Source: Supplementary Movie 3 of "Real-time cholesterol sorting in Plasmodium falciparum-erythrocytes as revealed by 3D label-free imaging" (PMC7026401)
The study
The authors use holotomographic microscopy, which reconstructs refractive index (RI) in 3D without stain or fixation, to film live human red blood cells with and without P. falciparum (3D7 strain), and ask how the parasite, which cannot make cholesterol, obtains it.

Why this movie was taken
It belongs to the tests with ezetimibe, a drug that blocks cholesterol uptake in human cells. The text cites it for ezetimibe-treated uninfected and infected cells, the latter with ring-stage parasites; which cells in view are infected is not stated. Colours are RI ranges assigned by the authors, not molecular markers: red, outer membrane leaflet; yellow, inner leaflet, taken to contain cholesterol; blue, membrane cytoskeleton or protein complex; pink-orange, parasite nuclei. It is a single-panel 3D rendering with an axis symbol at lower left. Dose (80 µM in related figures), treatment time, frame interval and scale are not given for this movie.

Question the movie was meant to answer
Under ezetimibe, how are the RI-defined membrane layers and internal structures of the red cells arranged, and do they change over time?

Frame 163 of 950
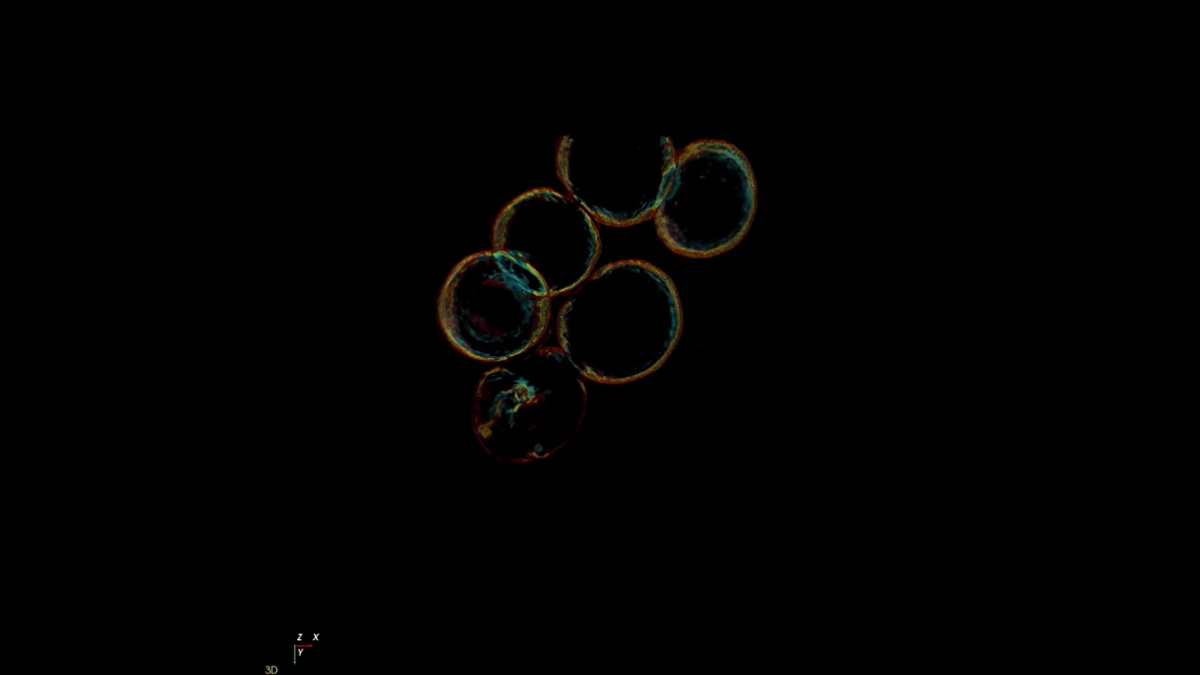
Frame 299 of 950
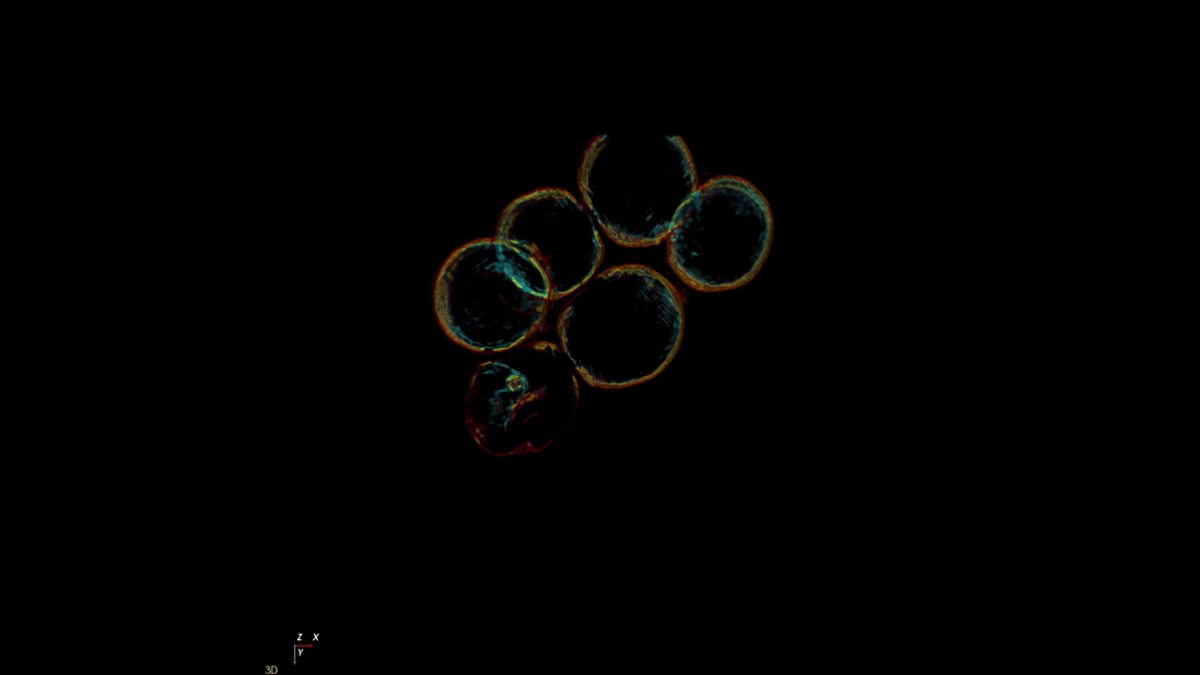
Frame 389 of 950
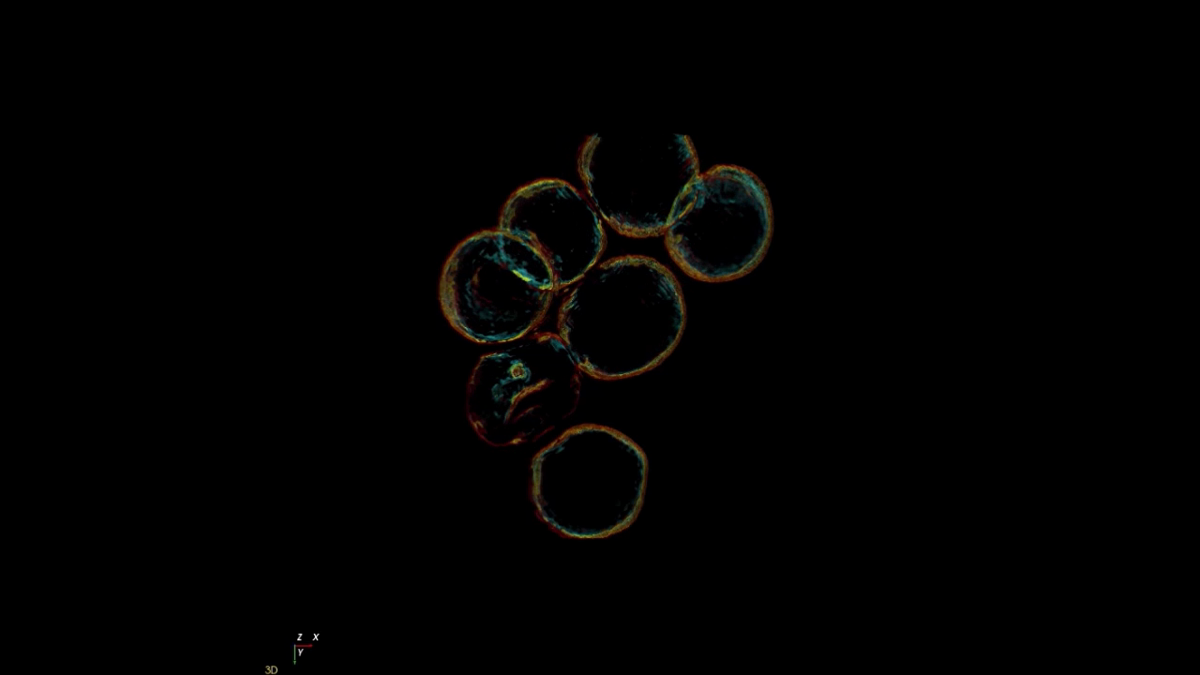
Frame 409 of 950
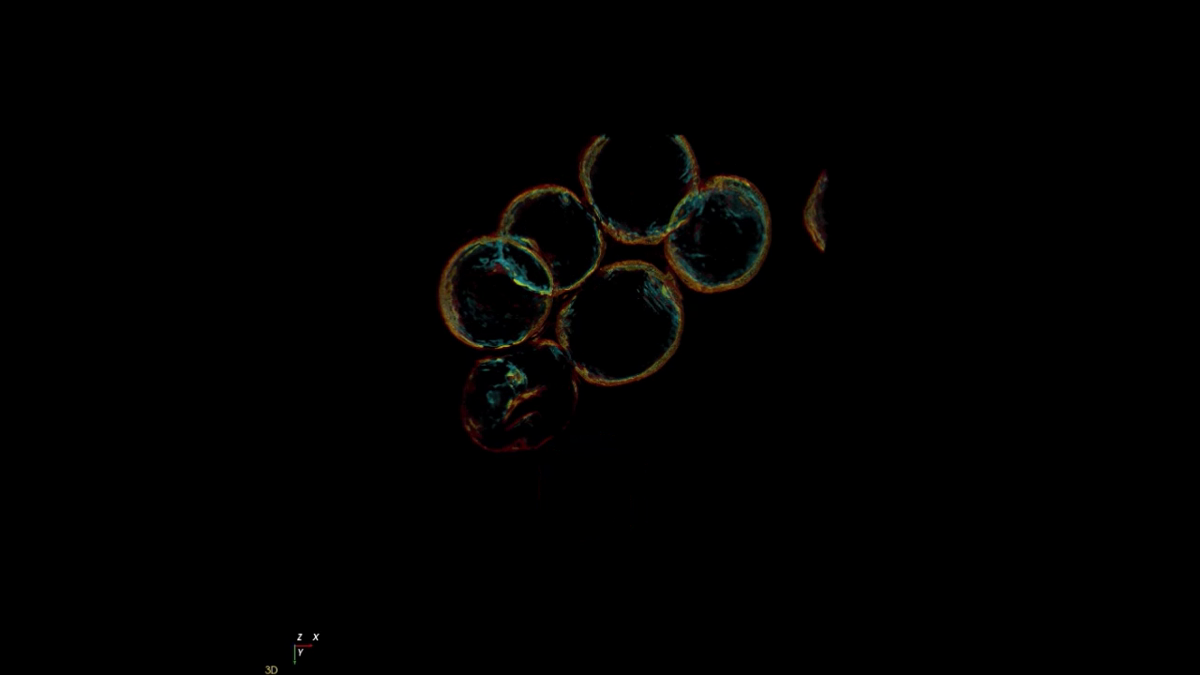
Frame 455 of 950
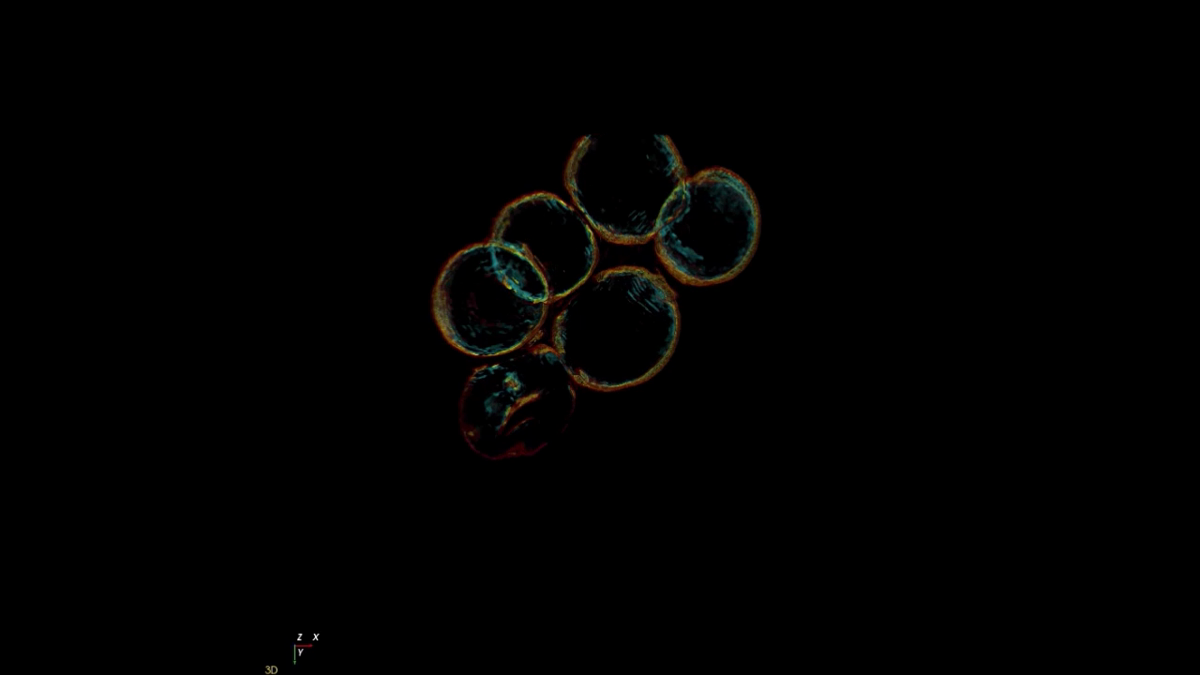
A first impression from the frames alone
A persistent internal body nested in reverse order to the cell rim, alternating between a shelled ring and an irregular patch. Seen: a small body keeps its place beside the same streaks while the cell drifts. It repeatedly shows skeleton/protein range outside, inner-leaflet range inside and often a reddish core (e.g. 271, 353, 569, 678, 813, 949), and becomes irregular between (409, 479, 591, 703, 839). Known: ring-stage parasites change shape and sit in a vacuole. Inference: refractive index probably falls toward the core, so this is probably a ring-stage parasite. The shell may be part of a smooth index gradient rather than a cholesterol-rich membrane. Some irregular phases (479, 839) coincide with changes in other cells, so tilt, focus or reconstruction may contribute. No clear nuclear range is visible.

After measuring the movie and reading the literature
Malaria parasite appears as a low-index ringed body
A small ringed body in one red cell is probably a malaria parasite, and its apparently reversed colour layers are what a pocket of lower refractive index inside haemoglobin would give under this colour scheme, much as in the paper's own Figure 4.

Two tests that the identity needs cannot be run: no DNA or vacuole stain and no raw index volumes are supplied. What follows concerns one body in one cell.

A red cell is packed with haemoglobin, which has a high refractive index. A young parasite in its vacuole holds less, so it should look like a pocket of lower index. The first reader saw a body in the lowest cell whose colour layers run opposite to the cell rim and which seemed to switch between ring and patch.

The body is real. Of 43 volumes, the 36 from frame 163 all show it, and it is already ringed at frame 85. A closed blue layer outside yellow is found in 37 of 37 scored volumes and at 26 of 4440 random points, most repeating at a few sites. My first per-sector count was biased and is withdrawn, because random points score almost as high. The centre is redder than the shell in 34 of 36 volumes but strictly red in only 17.

The reversed order does not need a special membrane. In the same cell, the two streaks carry red on the sides facing each other and blue on the outer sides, in 17 of 17 volumes each, as expected of a low-index dimple or fold. Around a low-index body the same rule gives blue, yellow, red going inward. The core red resembles rim red and not the Movie 2 nucleus. In Fig. 4C,F the body looks darker than cytosol, and another tomography study reports low index at ring stage. Against this, ring and invading parasites in Fig. 3 have nuclear-red centres, and the nuclear channel may be off in Movie 3. I hold the low-index core at about 75%.

The switching is overstated. All five volumes called irregular still pass the closure test. Area varies continuously (CV 0.26), with no clear cycle, and the differences are between volumes, not frame transitions. Other cells explain about 20%, not significantly (p=0.068). Parasite movement, tilt and reconstruction remain open, and no time stamp exists.

The paper already pictures this kind of body in Fig. 4A,D. One tension remains: citing Movie 3, the text reports no translocation of yellow membrane around parasites, yet this one has a yellow shell. As yellow is an index window, that neither proves nor disproves cholesterol uptake.

Overall: a reasonable inference about an ordinary object, with little new.

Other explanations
1. Tilt, focus or reconstruction as a major cause of the shell change, 45%. For: little memory between volumes; weak correlation with rim red elsewhere (rho 0.39, p=0.019, uncorrected, 1 of 5 tests). Against: other-cell colour areas explain R2=0.20 (permutation p=0.068); at 839 they are all within 0.5 robust SD while the body is at -2.8. Local tilt of this cell is not excluded.
2. High-index core: nucleus with layers round it, as the authors read Movie 2, 20%. For: nuclear-red centres in Fig. 3D-S and Movie 2. Against: core colour here, darker grey body in Fig. 4C,F.
3. Fold or dimple edge, not a parasite, 10%. For: next to the streaks, which have the same colour rule. Against: closed in 37 of 37 volumes, compact, similar to bodies in infected cells of Fig. 4.
4. Cholesterol-rich shell, 10%, not exclusive of a parasite. For: yellow is the authors' inner-leaflet range. Against: a smooth low-index edge must cross that range; their index and bodipy-cholesterol images did not co-localise. Untested here.
5. Codec or transition artefact, under 2%: r=0.997 between start and middle of volumes.

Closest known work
PMC7026401 (opened, source), nearest: same type of body in Fig. 4A,D; colours read as membranes, this cell not followed in time. 
PMC9673388 (opened, passages): same kind of tomography; says the ring-stage vacuole region has low index; static, untreated, no colour nesting. 
PMC12116788 (opened, passages): early parasites become amoeboid and, citing earlier work, interconvert with spherical forms; no index shell. 
PMC8889714 (opened, passages): index falls in parasitised cells; no shell or dynamics. 
Left as new: only the volume-to-volume area record of one body, cause unknown.

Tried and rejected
Per-sector order as evidence: withdrawn, random points give 17205/17471; this also removes the Movie 2 sector count. First null without recentring gave 6 of 1440; the fairer recentred one gave 26 of 4440. Cycle in the shell: no clear peak, N=36, significance not tested. Transition artefact: rejected. Saturated nuclear red: absent, with Movie 2 as positive control, but channel settings may differ. Global quality as full cause: not shown, not excluded. Time base: no stamp in this movie. Automatic location failed in most volumes before 163, so only frame 85 was scored there.

